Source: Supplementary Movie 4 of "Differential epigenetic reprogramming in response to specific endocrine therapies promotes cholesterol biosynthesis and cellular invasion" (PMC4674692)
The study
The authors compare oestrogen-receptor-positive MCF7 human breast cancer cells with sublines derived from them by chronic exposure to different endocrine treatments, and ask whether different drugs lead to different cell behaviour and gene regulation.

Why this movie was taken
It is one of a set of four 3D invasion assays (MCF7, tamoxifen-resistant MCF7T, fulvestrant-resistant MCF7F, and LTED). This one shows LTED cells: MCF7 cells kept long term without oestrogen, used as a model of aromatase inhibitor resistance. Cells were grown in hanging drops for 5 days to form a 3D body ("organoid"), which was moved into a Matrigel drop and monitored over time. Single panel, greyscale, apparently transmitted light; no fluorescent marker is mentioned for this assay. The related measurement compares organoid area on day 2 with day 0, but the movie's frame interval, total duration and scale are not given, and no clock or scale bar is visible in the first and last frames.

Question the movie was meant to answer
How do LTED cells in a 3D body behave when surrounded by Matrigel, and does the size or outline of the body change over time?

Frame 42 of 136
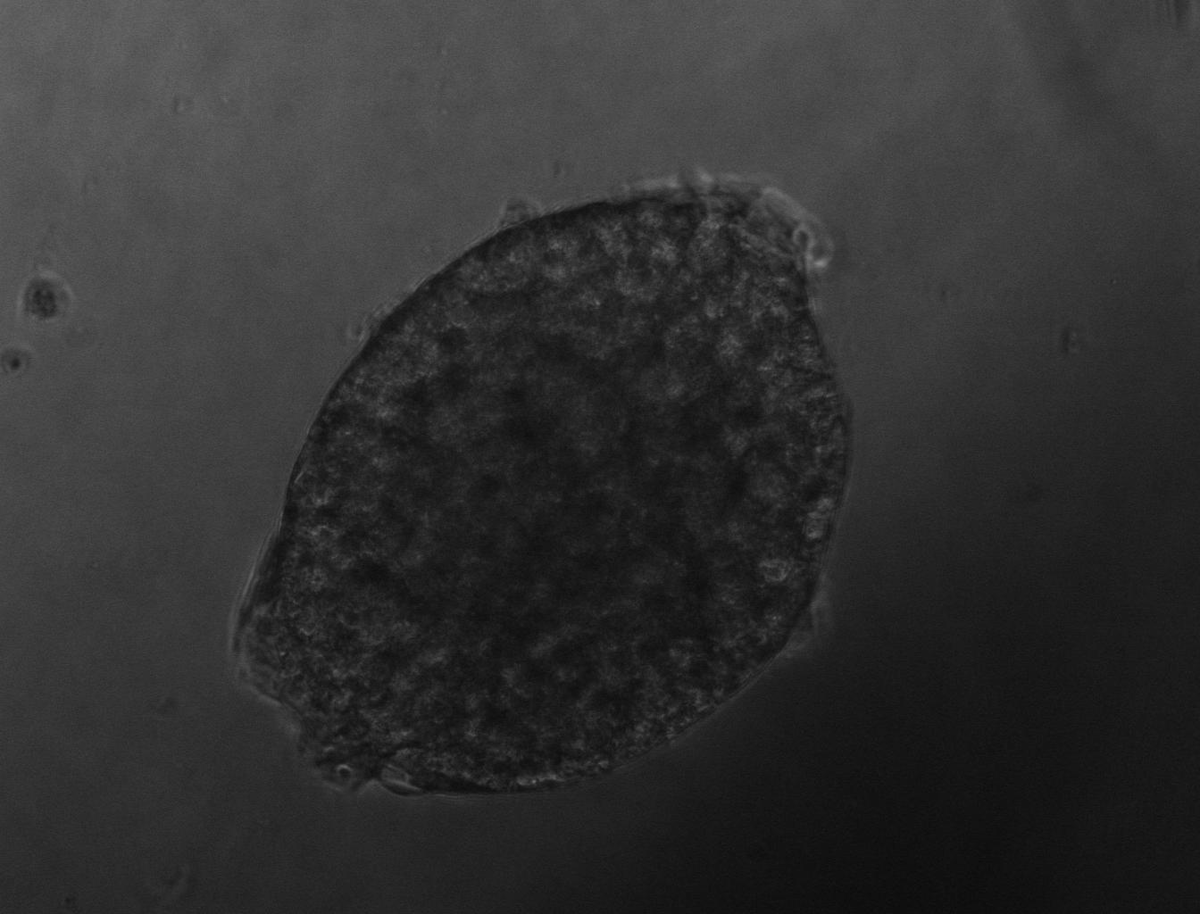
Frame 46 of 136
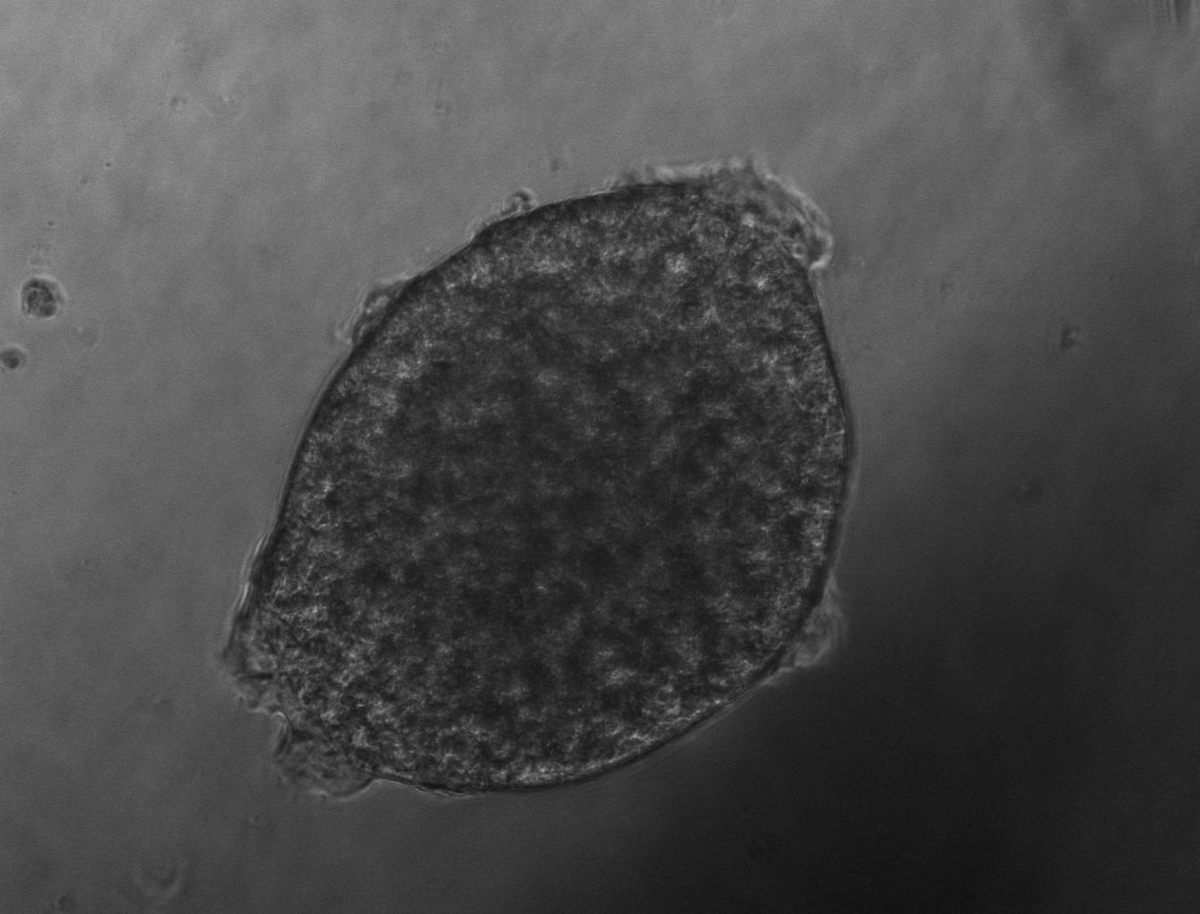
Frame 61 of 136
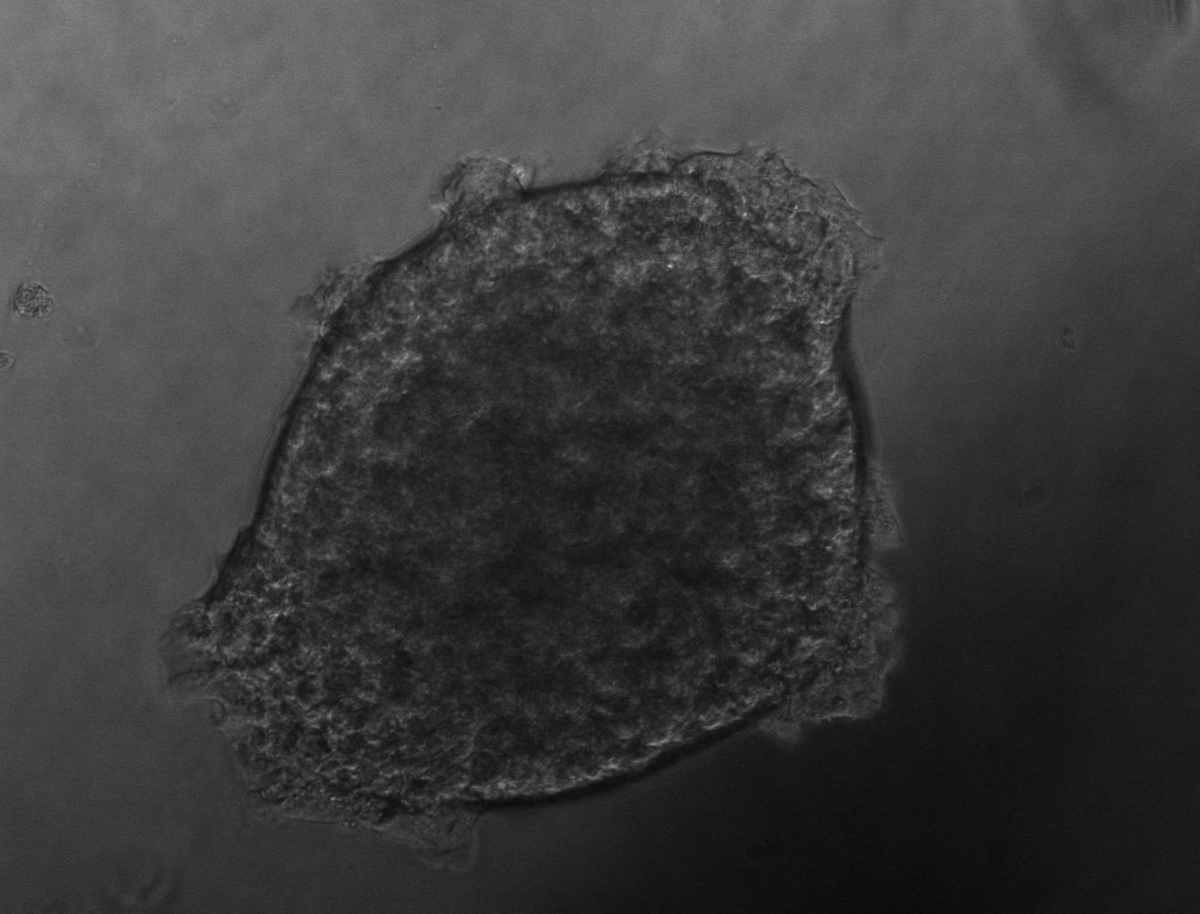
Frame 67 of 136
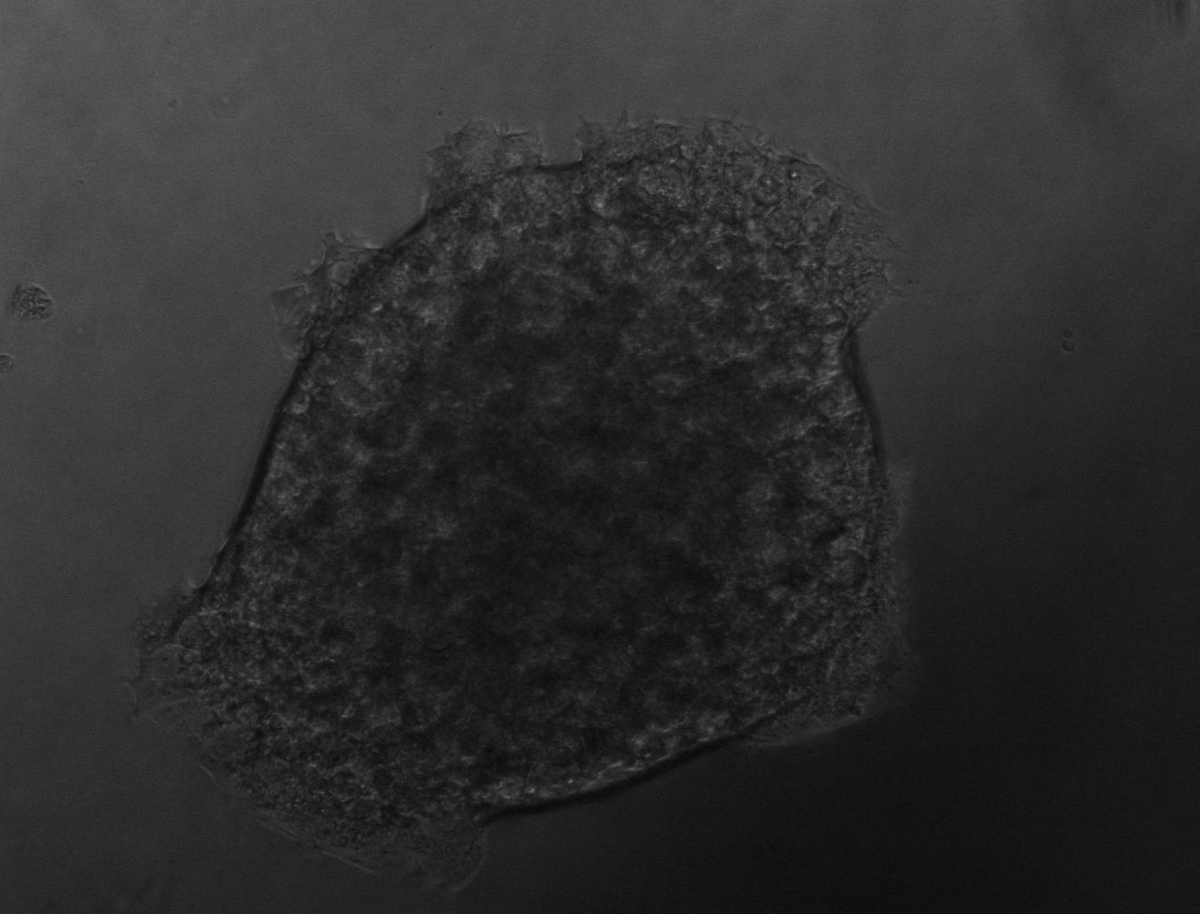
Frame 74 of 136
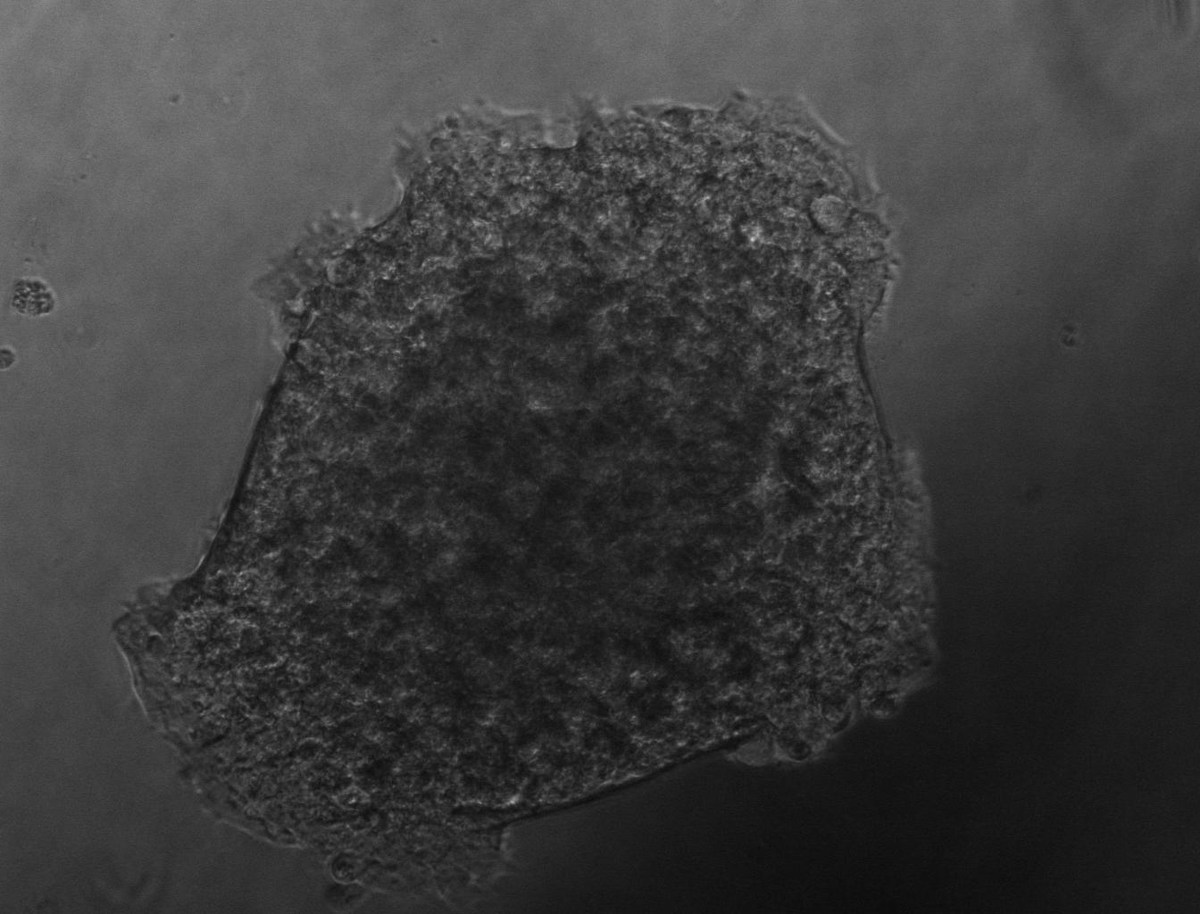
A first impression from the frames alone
The old rim persists beneath the outgrowths, then breaks up late. Seen: in frames 51-70 the dark, smooth boundary continues as a line behind the patch and dome instead of opening where they emerge. Granular tissue replaces it there by about frames 74-78. Free rim segments straighten and stay smooth while neighbouring outgrowths advance. Inference: invasion may have two steps, with a few cells spreading outside an intact bounding layer before that layer yields and the bulk moves through. The layer could be an actomyosin-tense surface epithelium or a deposited matrix shell. Alternative: the line is only the optical edge of a steep, thick body with thin cells passing above or below it, and refocusing near frame 74 exaggerates its loss.

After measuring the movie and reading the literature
Cells spread outward before the old edge fades
In one ball of hormone-deprived breast cancer cells, cells fanned out past parts of its old dark edge before that edge faded piece by piece; this looks more like ordinary droplet-like spreading than the bursting of a shell, although no three-dimensional images exist to prove it.

What cannot be settled comes first: these are single-plane, unstained movies. Whether the sheets lie on a surface, whether the body flattens, and whether its edge carries a contractile or matrix layer are all untested.

An LTED ball in Matrigel keeps a smooth dark outline, then sends out thin granular sheets. The first reader proposed that cells slip past an intact bounding layer that later yields.

Part of the order of events is real. At the lower-right dome the dark line runs behind new cells in frames 46-55. Over the lower-right half of this one body, the line was lost after the sheet had widened at 25 of 33 readable angles, with a median lag of 7 frames. These angles belong to a few outgrowths. Against it, 12 of 38 angles lost the line before or without a measured sheet, nearly all in the middle of the free lower rim, and behind the upper-right patch the line is already indistinct by 51-58. Cells outside a dark line are also seen in mock and ethanol LTED bodies, 2 of 2, by eye, though a kymograph of the ethanol body does not clearly show the line fading at one site.

The timing was wrong. Loss occurs at about 55-66 behind the dome, 74-76 on its flank and 80-89 in the lower rim. A refocus at 70-71 dims both free rims where there is no sheet, so some of the change at 71-76 is optical.

The layer interpretation is not supported. At the focus jump of frames 17-18 pale fringes become a dark line, although its depth changes little. Non-spreading MCF7 bodies also have a strong dark rim. I saw no gap, recoil or fragments. One of two free segments went from convex to slightly concave, after the refocus; the other was straight throughout. That hints at tension without requiring a separate layer.

The best account, inferred at about 65%, is wetting-like spreading: a thin sheet leaves the foot of a thick cap, whose steep side is the dark line and which fades as the cap slopes down. This is known for breast DCIS spheroids with measured height profiles, aggregates on fibronectin and MCF7 spheroids on collagen. Shell perforation is known from stained spheroids and cannot be tested here.

The source paper reports the spreading and area ratios, not the rim. Little is left as new. A z-stack through one rim segment before and after a sheet passes, stained for actin and laminin, would decide.

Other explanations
1. Distinct bounding layer (contractile surface epithelium or matrix shell) crossed first, yielding later: about 12%. For: cells outside before line loss at 25 of 33 angles; smooth free segments; lower rim goes to concave (1 of 2 segments, after refocus). Against: line appearance depends on focus; strong rim in non-invasive MCF7; no gap, fragment or recoil seen. A shell invisible in transmitted light is not excluded.
2. Refocus at 70-71 as main cause of the loss: about 15%. For: both free rims dim at 70-72 without outgrowth; several losses cluster at 74-76. Against: dome and lower-left losses at 48-66 precede it; lower rim persists to 80-89.
3. Loose cells already outside attach, spread and later join: about 8%. For: cells and debris surround the bodies at the start (frame 1). Against: outgrowths look contiguous with the rim; single-cell origin not traced.

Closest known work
Nearest: PMC12442610 (opened passages): breast DCIS spheroids spread as cap, foot and precursor film, contact angle falling as the core flattens. Same: sheet first, cap later. Differs: cell line, RAB5A, substrate, height profiles measured.
PMC5691206 (opened passages): aggregates on fibronectin glass spread as a monolayer film while the aggregate contact line stays near the initial radius; bright field, no Matrigel.
PMC11696905 (opened passages): MCF7 spheroids spread cohesively on collagen gel, explained by wetting and interface tension; same parental line, not LTED, plated on the gel.
PMC9498339 (opened passages): breast cancer spheroids perforate a stained collagen IV/laminin shell; the known form of the shell idea.
PMC10605924: title and opening only.
Left as new: only that an LTED body in this assay shows this order over part of its edge; no new mechanism.

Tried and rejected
Single break-up at 74-78: rejected, loss spans 45-89, or 48-89 without the likely fault at 38 deg. Persistence behind the upper-right patch: not supported. Loss strictly following outgrowth everywhere: rejected, 12 of 38 angles go against it. Refocus as whole explanation: rejected by earlier losses. Outgrowth width at top and upper left: unusable. Late interior null tracks: contaminated by the rim. Frame-46 sagitta: dropped, line not yet detected there. Last frames of s7 and s8 resemble their first frames and were ignored.

